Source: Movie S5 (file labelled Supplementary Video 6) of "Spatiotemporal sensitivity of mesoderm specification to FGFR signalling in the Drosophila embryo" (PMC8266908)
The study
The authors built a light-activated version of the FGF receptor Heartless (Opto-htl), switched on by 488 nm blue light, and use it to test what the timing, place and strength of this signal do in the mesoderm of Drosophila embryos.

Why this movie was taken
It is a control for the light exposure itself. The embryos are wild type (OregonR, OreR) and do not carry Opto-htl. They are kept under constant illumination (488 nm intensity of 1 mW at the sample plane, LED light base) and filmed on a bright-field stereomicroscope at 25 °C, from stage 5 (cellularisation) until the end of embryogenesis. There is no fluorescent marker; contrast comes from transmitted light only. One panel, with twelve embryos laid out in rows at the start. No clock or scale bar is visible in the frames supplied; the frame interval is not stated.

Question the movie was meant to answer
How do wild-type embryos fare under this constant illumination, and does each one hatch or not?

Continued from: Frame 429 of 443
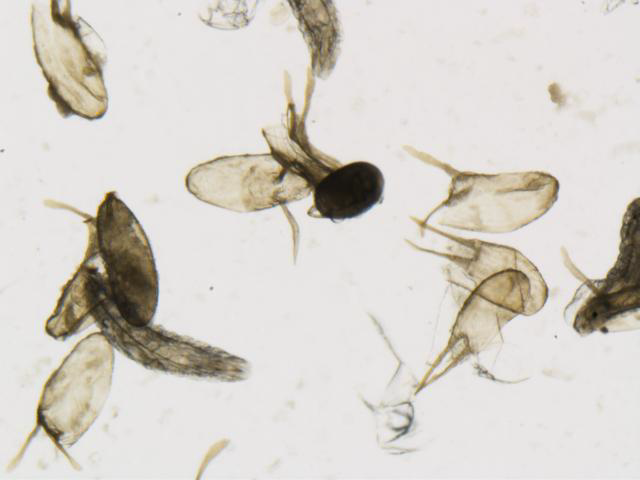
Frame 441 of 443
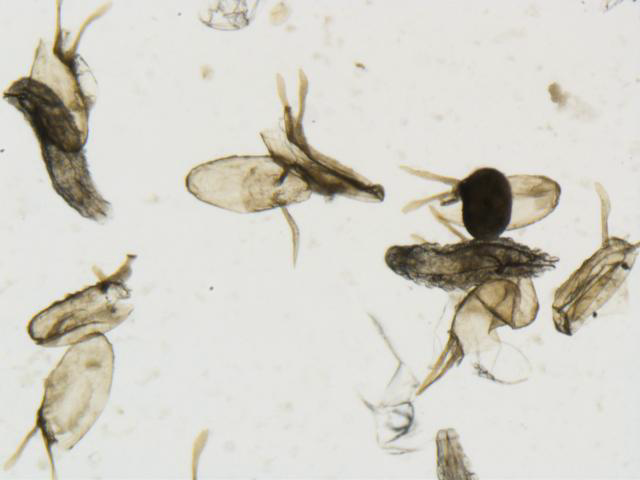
No further hatching is visible, so the count stays at probably ten of twelve, but the third-row middle embryo is alive. From frames 430 to 439 it mostly lies still on end while dark loops and lines inside it rearrange from frame to frame, far more than anything changes in the empty shells. At frame 440, as two larvae pass, it lies on its side and shows a late embryo's anatomy: a dark looped tube, probably gut or trachea, and dark lines running toward the posterior end. By 441 it is on end again, on an empty shell beside a larva, still rounded and unopened. It has filled its tracheae and moves, so what it lacks is the final escape.

The top-left embryo leaves the left of the field by frame 430. At 432 it lies at the bottom edge, its posterior end against a larva, and at 433 to 436 at the right edge, again touching a larva at 435; it is out of view by 437. A larva probably towed it across the field, with shell snagged on cuticle. Its shell is intact and its yolk dense at the last sighting, so it is delayed or has since died.

Sustained crawling shows that neuromuscular function survives the light in the hatched majority. Two failures among twelve cannot be assigned to phototoxicity, background lethality or delay.

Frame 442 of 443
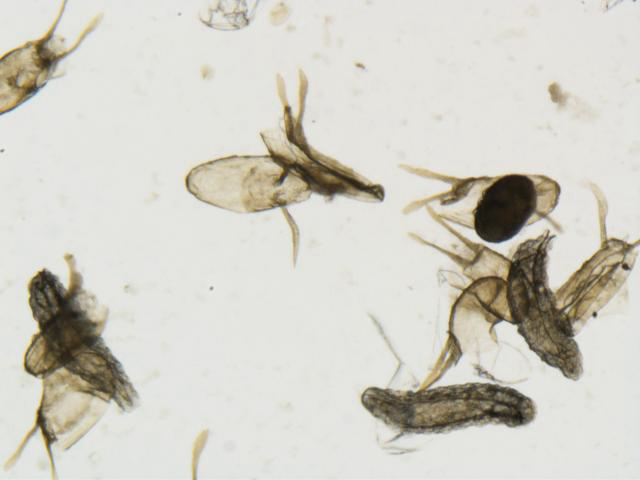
The free larvae keep reorienting and crawling, so locomotion under this light is still intact near the end of the movie. The larva beside the third-row middle embryo has swung its front through a little more than a right angle: its forked, narrow end, probably the posterior spiracles, stays near the same spot while the blunt end now points away from the embryo, across the crumpled shells. In other work, larvae turn this way by contracting anterior body-wall muscles on one side. The larva at the bottom edge has moved fully into view, with paired tracheal trunks along its length, and another, probably the one on the left, has crossed onto the bottom-left shells.

The third-row middle embryo tilts and slides slightly on its shell, most simply through contact with the turning larva rather than its own movements. A blurred appendage now shows beside it and may be its own, revealed by the tilt. Its outline is still smooth and unopened, so the count stays at probably ten of twelve.

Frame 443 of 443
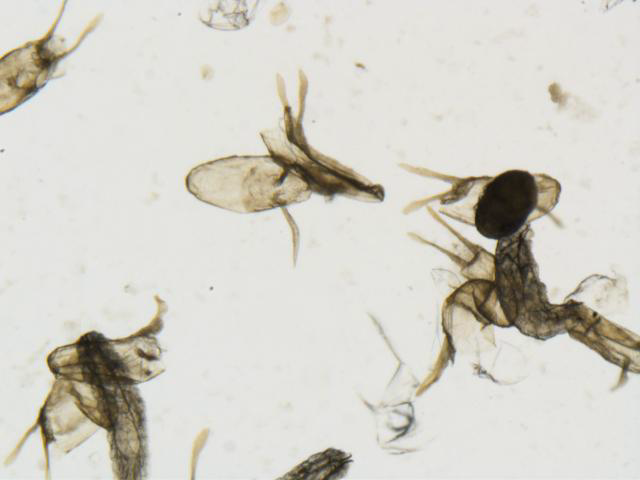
The hatched larvae are still crawling and bending strongly in the last frame, so their nerve and muscle function has outlasted the whole light exposure. The larva below the third-row middle embryo bends its front sharply sideways, probably by one-sided body-wall contraction, and presses against or into the neighbouring empty shell, which has swung round until its appendage points the opposite way. Its forked tail now touches the embryo, which shifts slightly but stays smooth, dark and unopened, so this displacement is again passive. The bottom-edge larva has mostly crawled out of view. The left larva now reaches the lower edge, and the shell it overlaps has turned with it.

The movie ends with probably ten of twelve hatched. For most wild-type embryos, this light is compatible with complete embryogenesis, so widespread failure in Opto-htl embryos could not readily be blamed on illumination alone. Of the two that did not visibly hatch, the third-row middle animal had filled tracheae and was still moving inside its shell a few frames ago, so it was alive and late in development. The top-left one, out of view, moved but never showed clear tracheae; whether either could still hatch is open.

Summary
Drosophila embryogenesis turns a yolk-filled syncytium into a larva that can break its own shell. Here most wild-type embryos begin in cellularisation; two look slightly older. By frame 57 all have gastrulated, folding the epithelium and moving tissue inward. Germ-band extension and retraction probably follow, and by frame 169 the yolk condenses in most embryos as the midgut likely encloses it. At frames 206–225 the yolk splits into lobes in eight embryos, and by about 264 in all twelve, fitting midgut constriction by mesoderm-derived visceral muscle. From about 245–271 eleven embryos begin to twitch inside their shells; the top-left one follows at about 300. Dark tracheal lines appear in eleven embryos between about 330 and 370, probably as gas replaces liquid, but not clearly in the top-left. Heads emerge from frame 378 and hatching runs until about 428. The freed larvae crawl, bend and drag shells until frame 443, so nerve and muscle work. Mesoderm spreading under native Heartless is never resolved; only its later products suggest it succeeded. The frame interval is not stated, but the study's companion hatching movies carry clocks at three minutes per frame and reach the same landmarks at similar frame numbers, so this one probably covers about 22 hours.

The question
Wild-type embryos mostly fare well: probably ten of twelve hatch under constant illumination. Eight exits are well supported: top-right (389–392), second-row right (400), third-row right (404), top-middle (405–408), bottom-left (408), second-row left (410), bottom-right (417) and second-row middle (424–428). Bottom-middle (411–413) and third-row left (413–421) are probable, because crawling larvae or the field edge hid their exits. Two do not visibly hatch. The third-row middle embryo filled its tracheae and still moved inside its shell at frame 439, so it was alive. The top-left embryo moved but showed no clear tracheae and was carried out of view by 437. There is no wild-type dark control here, but the companion Opto-htl movie in the dark also ends with at least one of twenty unhatched, so occasional failure does not require light. In the companion Opto-htl movie under light, none of twenty hatches in about 30 hours.

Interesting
1. Gas filling predicts hatching: in the ten animals that hatched, the head emerged roughly 40–56 frames after tracheal lines appeared, probably two to three hours, and the first four to fill were the first four to emerge. Third-row middle breaks the rule, filling at about 364 and never emerging. I am fairly sure of the order but not of a causal link. Perturbing gas filling or ecdysone in more embryos would test it.

2. Several larvae stall half-emerged for 20 or more frames, then exit within a few. In three exits followed in the dark Opto-htl movie, emergence took about three to seven frames; here two animals were as quick. Constant blue light may disturb the final escape, or the shells or humidity may differ. I am confident of the pattern, not its cause. Wild-type siblings filmed in dark and light on one stage would separate these.

3. The top-left embryo lagged more at each later step: it gastrulated with the others, but its midgut subdivided last, it moved about 30–60 frames late, and its tracheae never clearly filled. That suggests progressive slowing rather than early arrest. Orientation may hide some landmarks, so I am moderately sure. A marked embryo followed past frame 443 would show whether it hatches.

